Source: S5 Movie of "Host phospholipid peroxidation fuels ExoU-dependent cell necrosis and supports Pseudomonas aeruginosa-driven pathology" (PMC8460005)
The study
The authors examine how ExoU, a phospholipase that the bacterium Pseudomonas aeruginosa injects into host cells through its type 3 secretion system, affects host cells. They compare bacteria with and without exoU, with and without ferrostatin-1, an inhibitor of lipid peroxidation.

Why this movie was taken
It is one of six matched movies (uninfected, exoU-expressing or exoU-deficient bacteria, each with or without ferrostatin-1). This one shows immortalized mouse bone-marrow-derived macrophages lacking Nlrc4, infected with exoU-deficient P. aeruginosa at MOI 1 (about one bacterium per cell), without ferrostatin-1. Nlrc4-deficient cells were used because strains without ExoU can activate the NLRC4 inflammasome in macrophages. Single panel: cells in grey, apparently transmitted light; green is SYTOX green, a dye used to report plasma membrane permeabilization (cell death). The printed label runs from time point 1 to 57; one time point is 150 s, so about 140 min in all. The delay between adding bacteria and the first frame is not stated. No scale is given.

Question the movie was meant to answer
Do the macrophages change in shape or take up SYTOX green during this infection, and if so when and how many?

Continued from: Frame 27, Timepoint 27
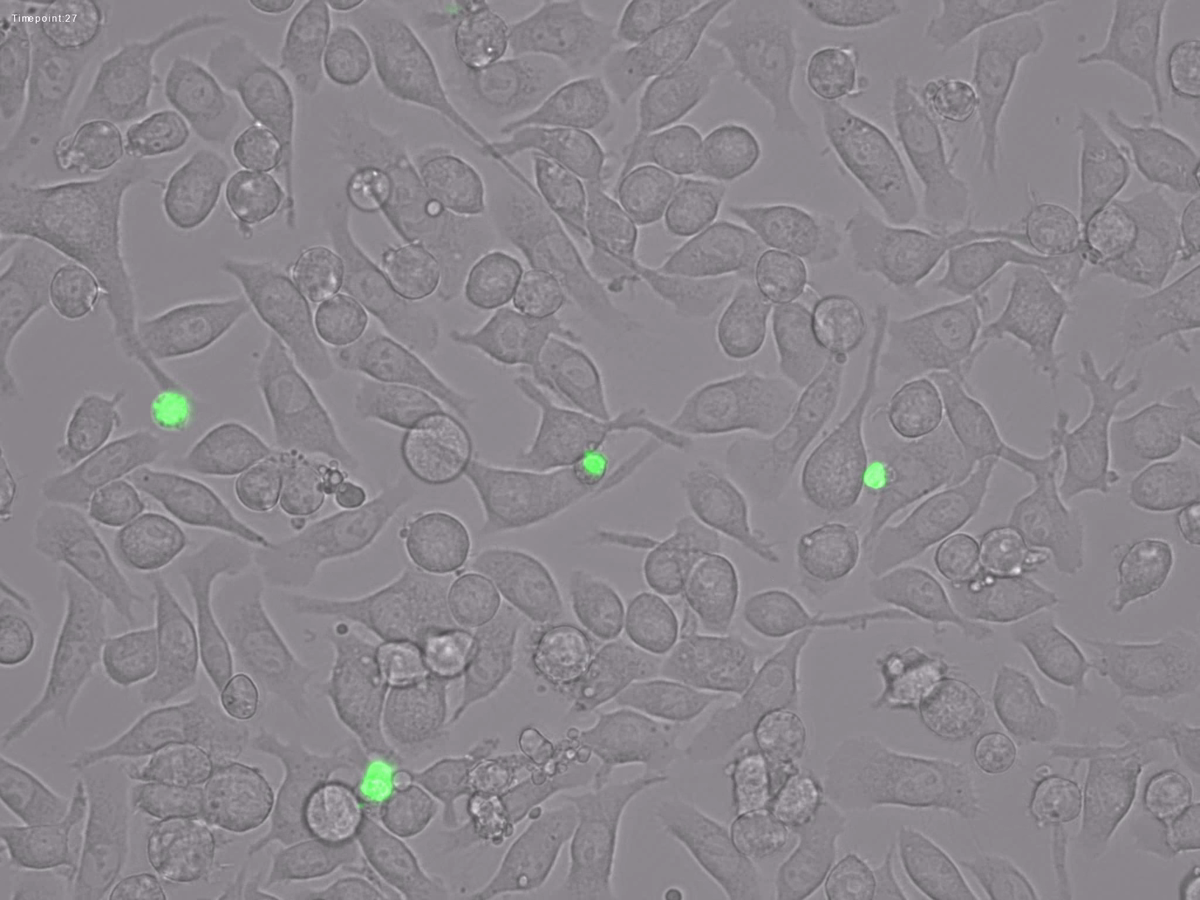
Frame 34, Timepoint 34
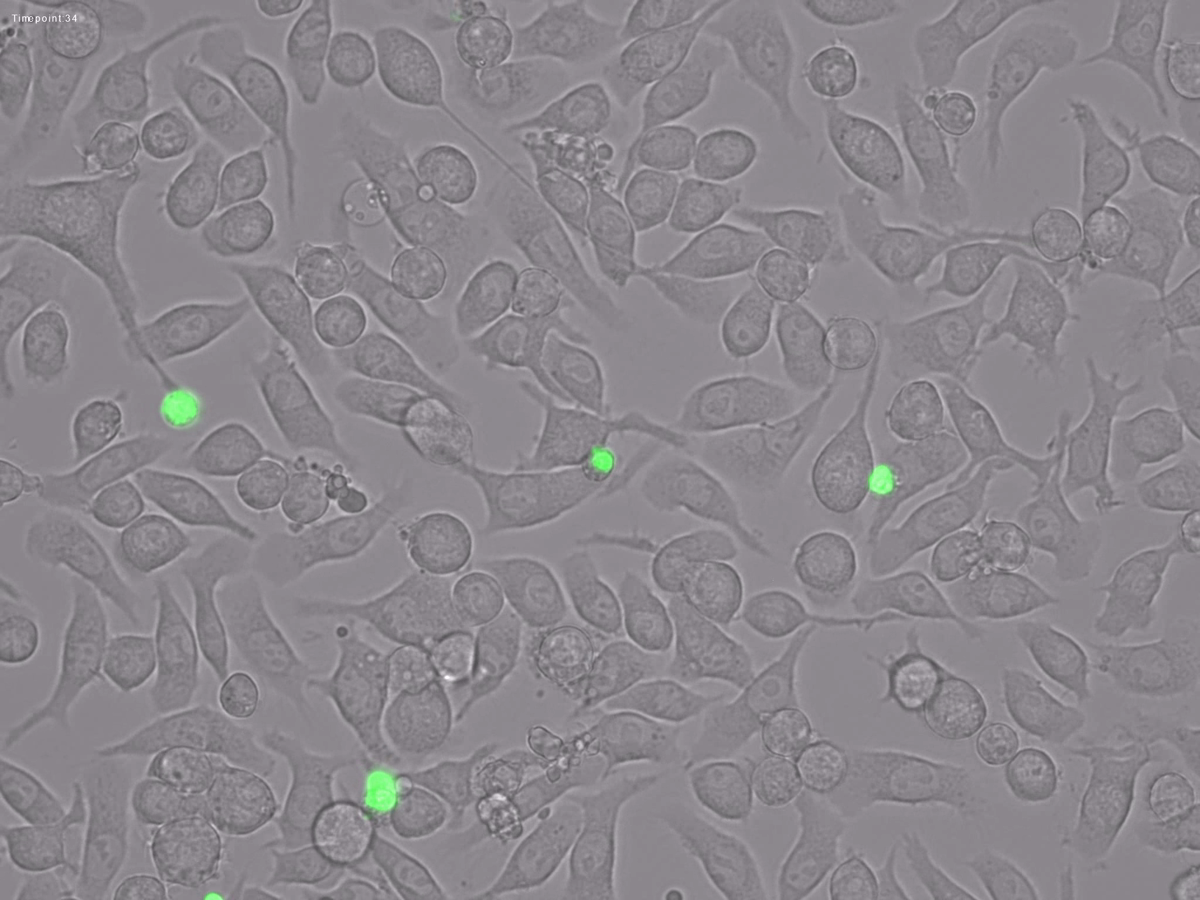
The clearest new injury candidate is a macrophage in the upper middle, beneath a spindle-shaped neighbour: around 80 min it breaks into a cluster of vesicles within about one or two time points, yet excludes SYTOX. Such abrupt, dye-negative blebbing fits early apoptosis, with caspase-activated contraction of the cortex. A fifth strongly SYTOX-positive body also appears at the lower edge from about 72 min, but it is only partly in the field and may have drifted in already dead.

Other suspects recover. The densely blebbed cell in the lower right pulls back into a compact round body, and the knobbly upper-right cell is smoother again, both without dye. This weakens the apoptotic reading of the first and favours reversible cortical blebbing. The two daughters born at about 60 min likewise stop blebbing and become smooth, round and dye-free by about 70 min, as expected once mitotic exit is over.

The very large round cell elongates abruptly at about 82 min, consistent with anaphase, though no furrow is visible. Its long axis runs along the band seen earlier, whereas a metaphase plate should lie across it. Most macrophages keep crawling, so infection is not causing widespread lysis.

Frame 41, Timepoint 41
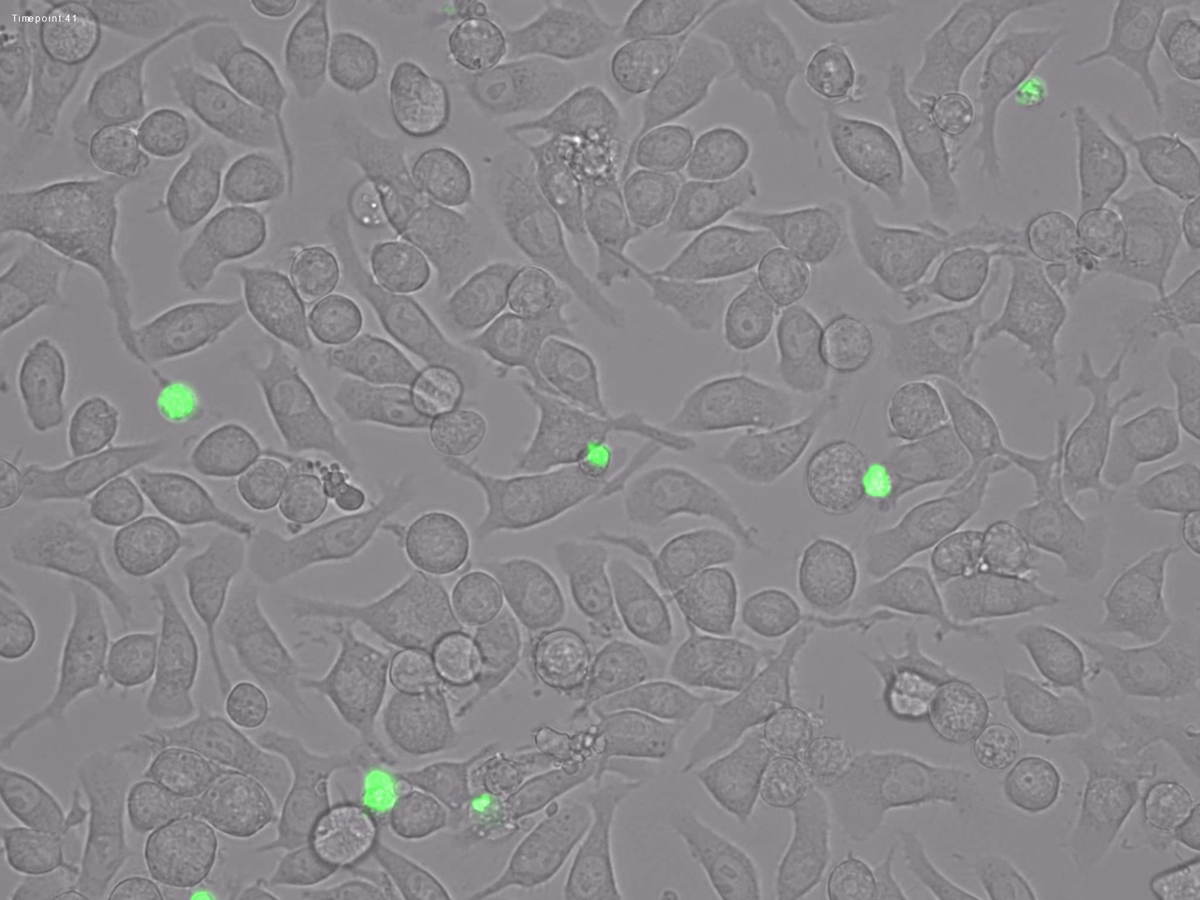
A second macrophage completes division while another, already fragmented, loses its membrane barrier. The very large round cell pinches into two by about 85 min, and its daughters bleb briefly, then remain as separate, dye-excluding round bodies. This confirms anaphase, presumably followed by actomyosin-ring cytokinesis. The stripe across the upper daughter continues the margin of the spindle cell beneath it, so it says nothing about chromosomes. Two tailed cells, one in the upper left and one beside the small dead body right of centre, withdraw their tails and round up, possibly to enter mitosis.

Among the vesicles right of the lowest dead body, a refractile fragmented cell becomes rounder and paler at about 87 min, shows faint SYTOX at about 90 min and a bright spot by 95 min. Loss of refractility just before dye entry suggests water entering as the membrane fails, which fits secondary necrosis after apoptosis. A patchily stained body also appears in the upper right at about 95 min, absent one time point earlier, so it probably drifted in already dead, making seven positive bodies. The upper-middle blebbed cell still excludes dye some 20 min on, supporting apoptosis. Death remains sporadic.

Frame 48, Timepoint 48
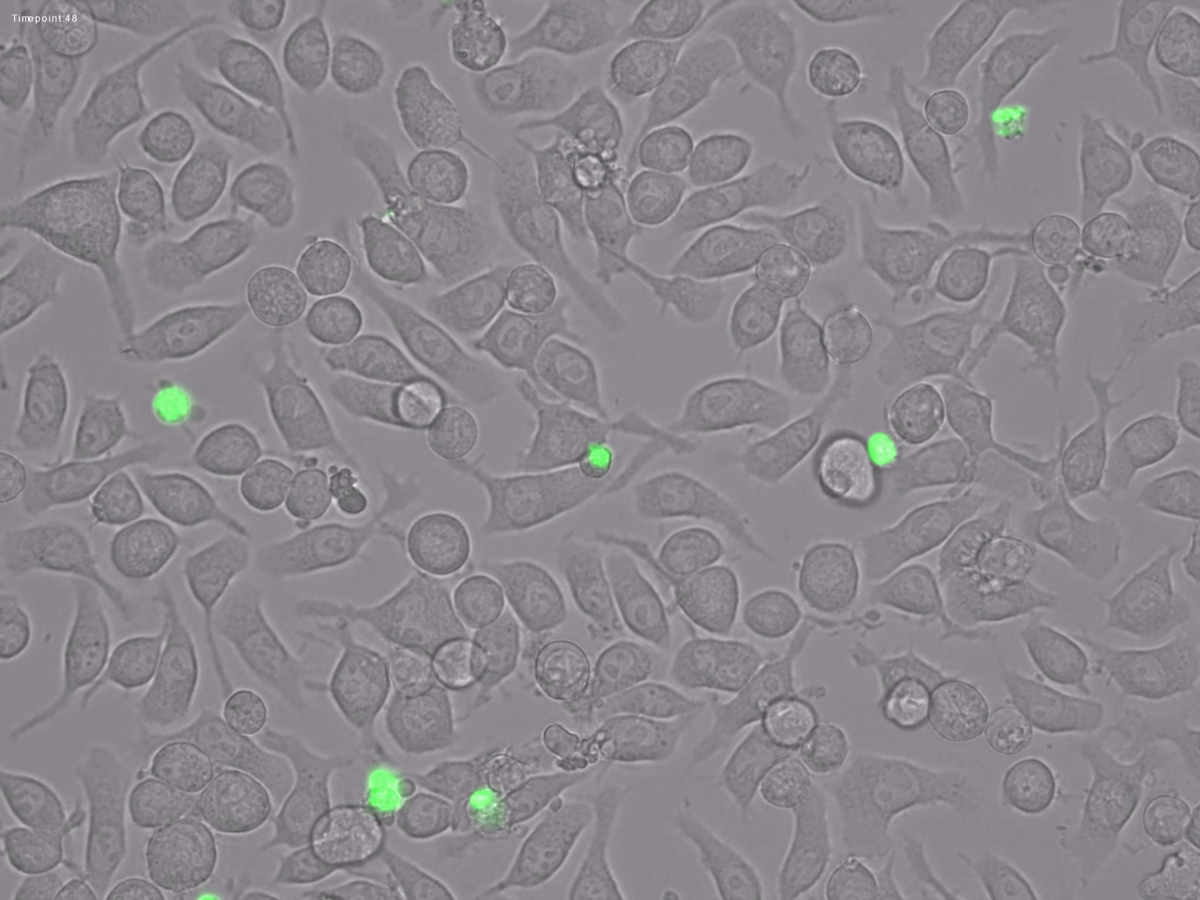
A long-suspected dying body finally bursts, while most macrophages keep remodelling with sealed membranes. The globule-filled body over a flat cell in the upper left has turned pale and swollen by about a third in width since about 48 min, its globules shifting freely inside; between about 107 and 110 min its outline vanishes and only clumped vesicles remain, with faint SYTOX specks among them by 115 min. Swelling, rupture, then dye fits secondary necrosis of a cell or corpse fragment, although partial digestion by the cell below is possible.

The upper-middle blebbed cell condenses around one bright, round body and still excludes dye almost 40 min after fragmenting, as expected of apoptosis. In the lower-middle corpse, SYTOX spreads from a spot to a broader patch.

Beside the small dead body right of centre, the rounded macrophage gains a thick refractile rim while the granular disc within it shrinks and shifts to one side. It is probably peeling off the dish, the disc being its remaining contact; a large vacuole is possible, but its membrane excludes dye.

Two rods about a quarter of a cell wide now lie on bare dish in the upper right, one there since about 67 min. They are probably bacteria. No wave of lysis is visible by about 118 min.

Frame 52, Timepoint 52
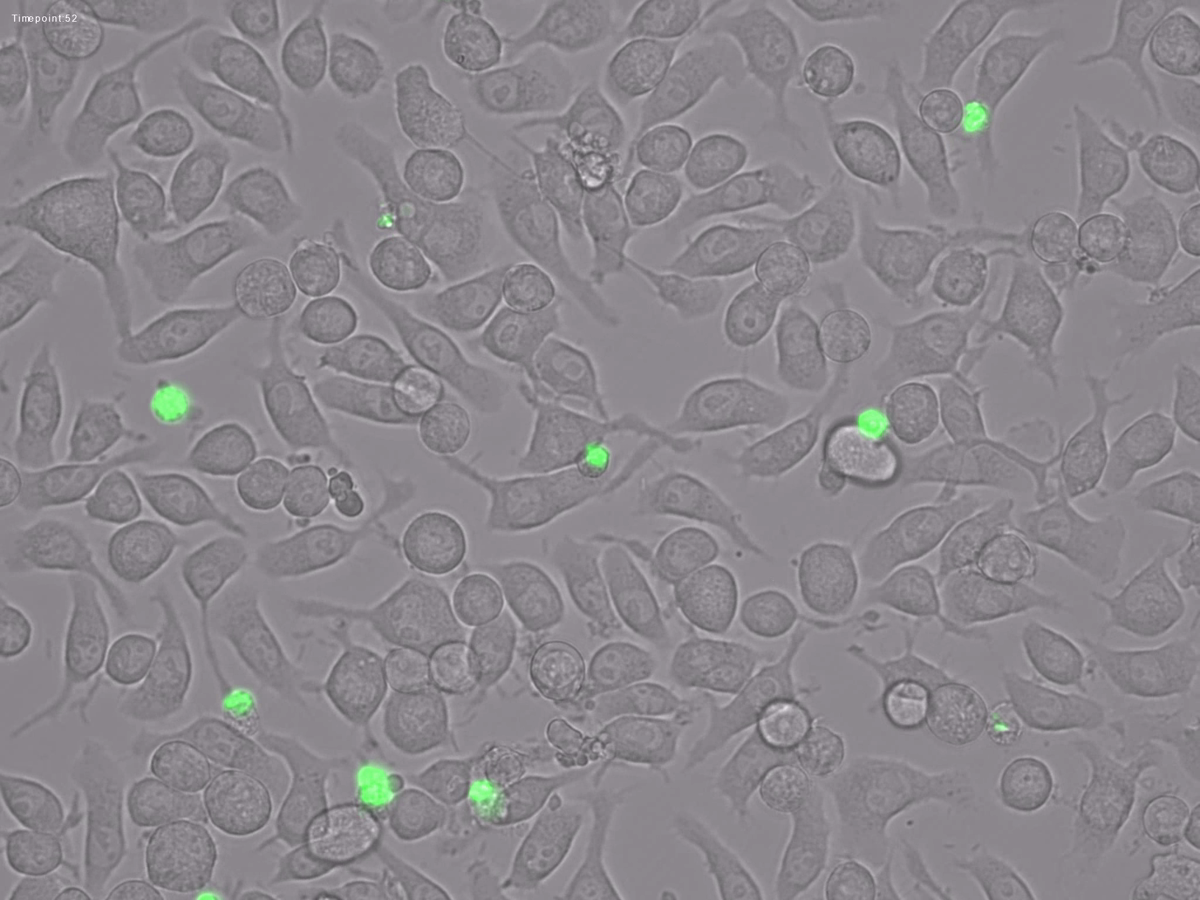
Two small bodies lose their membrane barrier almost together, the closest pairing so far, and both look like the end of deaths that began earlier. One, at the tip of a tailed macrophage in the lower left, was a compact, two-lobed refractile body at the start of the movie; its lobes merged by about 42 min and it became a round, spotted sphere. At about 122 min granular material lies outside it and faint SYTOX specks appear, and by 128 min the staining is patchy. The other, in the lower right, was already a pale sphere with lumpy contents at 118 min; its outline turns ragged at about 120–122 min, it gains a speck at about 125 min and a bright streak follows. Visible breakdown at or just before dye entry fits secondary necrosis, with condensed chromatin taking up dye first. The upper-left remnants also brighten into one small spot. About nine bodies are now positive besides that spot, but two late events cannot implicate bacteria.

The refractile macrophage right of centre becomes a smooth oval with a small dark lobe at its edge, as expected if it is still tethered to the dish by a narrow foot. It and the upper-middle blebbed cell still exclude dye, as do most macrophages.

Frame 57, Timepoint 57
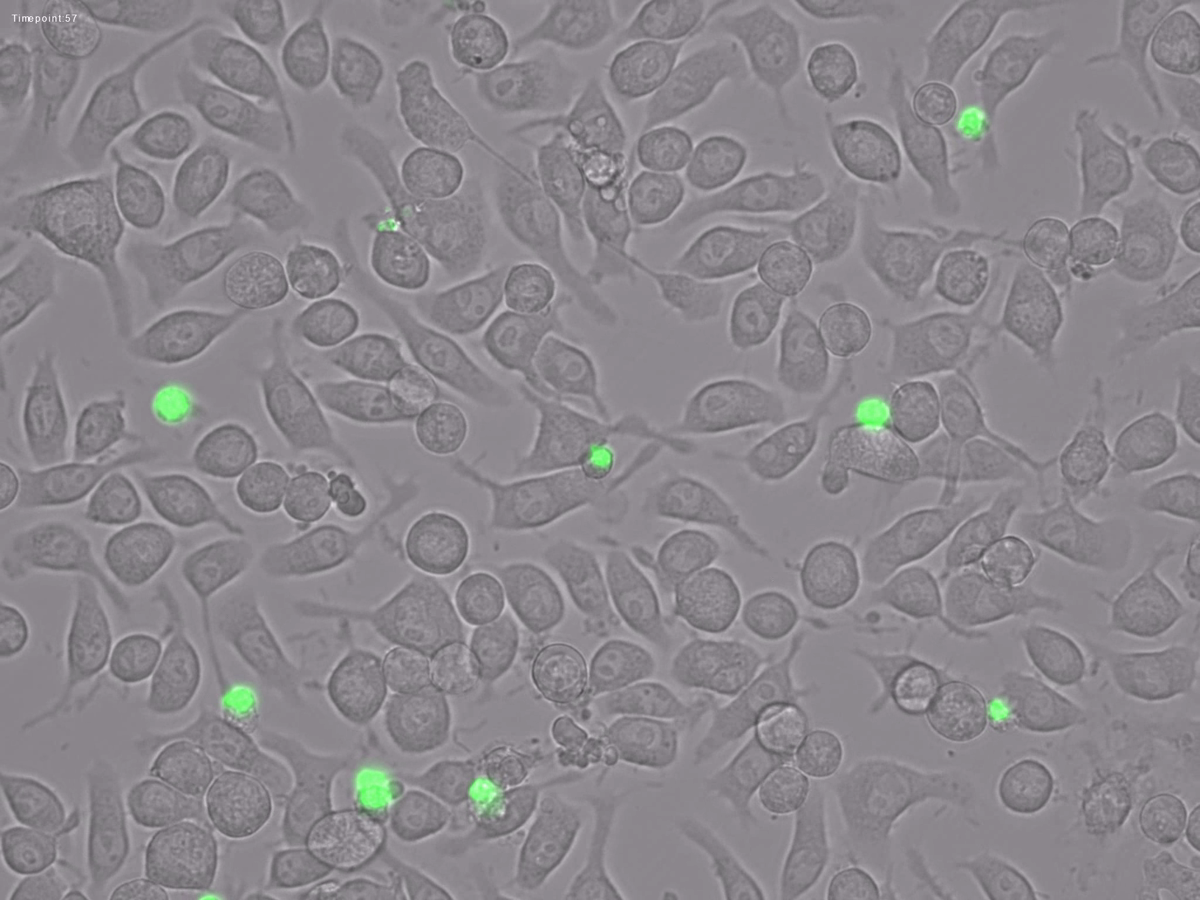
The refractile macrophage right of centre appears to be settling back onto the dish rather than dying. From about 130 min it progressively loses its bright rim and becomes a broad, granular body with a blunt foot where the small lobe was, still excluding SYTOX. This supports the retained-foot reading and probably reflects renewed adhesion. A slight focus change may add to the dimming, and early swelling before lysis cannot be ruled out.

The two recently permeabilized small bodies stain more fully: the lower-right streak becomes a compact bright body, and the lower-left one fills in, as dye reaches more nucleic acid. No further cell joins them. The upper-middle fragmented cell still shows no clear staining an hour after blebbing.

Several short rods now lie on bare dish between the macrophages, especially in the lower right. They are probably P. aeruginosa, so bacteria are present, but none can be followed into a cell or linked to a death.

By 140 min about nine bodies are strongly positive, three of them from the start, while most of well over a hundred macrophages retain their barrier. Only the matched uninfected movie can show whether these scattered deaths exceed background.

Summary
Macrophages crawl and probe by building actin protrusions, gripping the dish and contracting, and a living cell's membrane excludes SYTOX. Here, with neither bacterial ExoU nor host NLRC4, most cells kept that barrier for 140 min. Three bodies were already permeable at the start. Over the first 50 min or so many loosely attached, rounded cells spread or elongated, and no new body filled with dye. A small, already shrunken body beside a macrophage right of centre permeabilized at about 57–60 min. Scattered others followed, including a fragmented corpse at 90–95 min and two small bodies at about 123–128 min, giving about nine by the end. A cell in the upper middle blebbed into vesicles at about 80 min without staining, probably apoptosis. Other suspects recovered, among them the knobbly upper-right cell, now smooth and dye-free. Two cells divided, at about 57–60 and 82–85 min. Probable bacteria, as short rods, could be seen on bare dish from about 67 min.

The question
The macrophages do change shape, but few take up SYTOX. Early changes are mostly reversible spreading and retraction (Timepoints 1–22). Cell movement falls to about a third of its starting value, mostly in the first hour or so, while the area the cells cover does not shrink. Strongly positive bodies rise from three to about nine among well over a hundred cells, starting at Timepoints 24–25. At least two additions may have drifted in already dead, and no wave of lysis occurs. In the matched uninfected movie, a less crowded field, the count rises from one to four, all late, and movement also falls, to about half. So neither the slowing nor the scattered deaths can be credited to infection from one field each. With exoU-expressing bacteria the count climbs from about two to forty, so the assay would have shown widespread lysis.

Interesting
First, dye entry here mostly marks the end of a death, not its start. Bodies that were compact or vesicle-filled long before turn pale, swell or go ragged, and stain within a few time points (upper-left globule body, 107–115 min; lower-left body, compact from the first frame, 122 min). The upper-middle cell fragmented an hour before the end without clear staining. SYTOX therefore dates and counts deaths late. I am fairly sure of the sequence; test with annexin V and a caspase-3 reporter.

Second, bacterial numbers may differ between movies at the same nominal dose. Rods are few here but more evident by the end of the exoU-expressing movie and of the ferrostatin-1 movie with this same strain. Less bare dish here could hide some, so confidence is moderate. Label the bacteria and count them per macrophage before comparing deaths.

Third, all four daughters of the two divisions are still round at 140 min, one pair about 80 min after birth. Slow respreading might reflect loose attachment of the mothers, culture conditions or, less likely, remaining type 3 effectors: ExoS and ExoT are known to inactivate host proteins that facilitate phagocytosis (PMC13367040). Confidence is low with so few cells; time respreading with and without bacteria and in effector mutants.

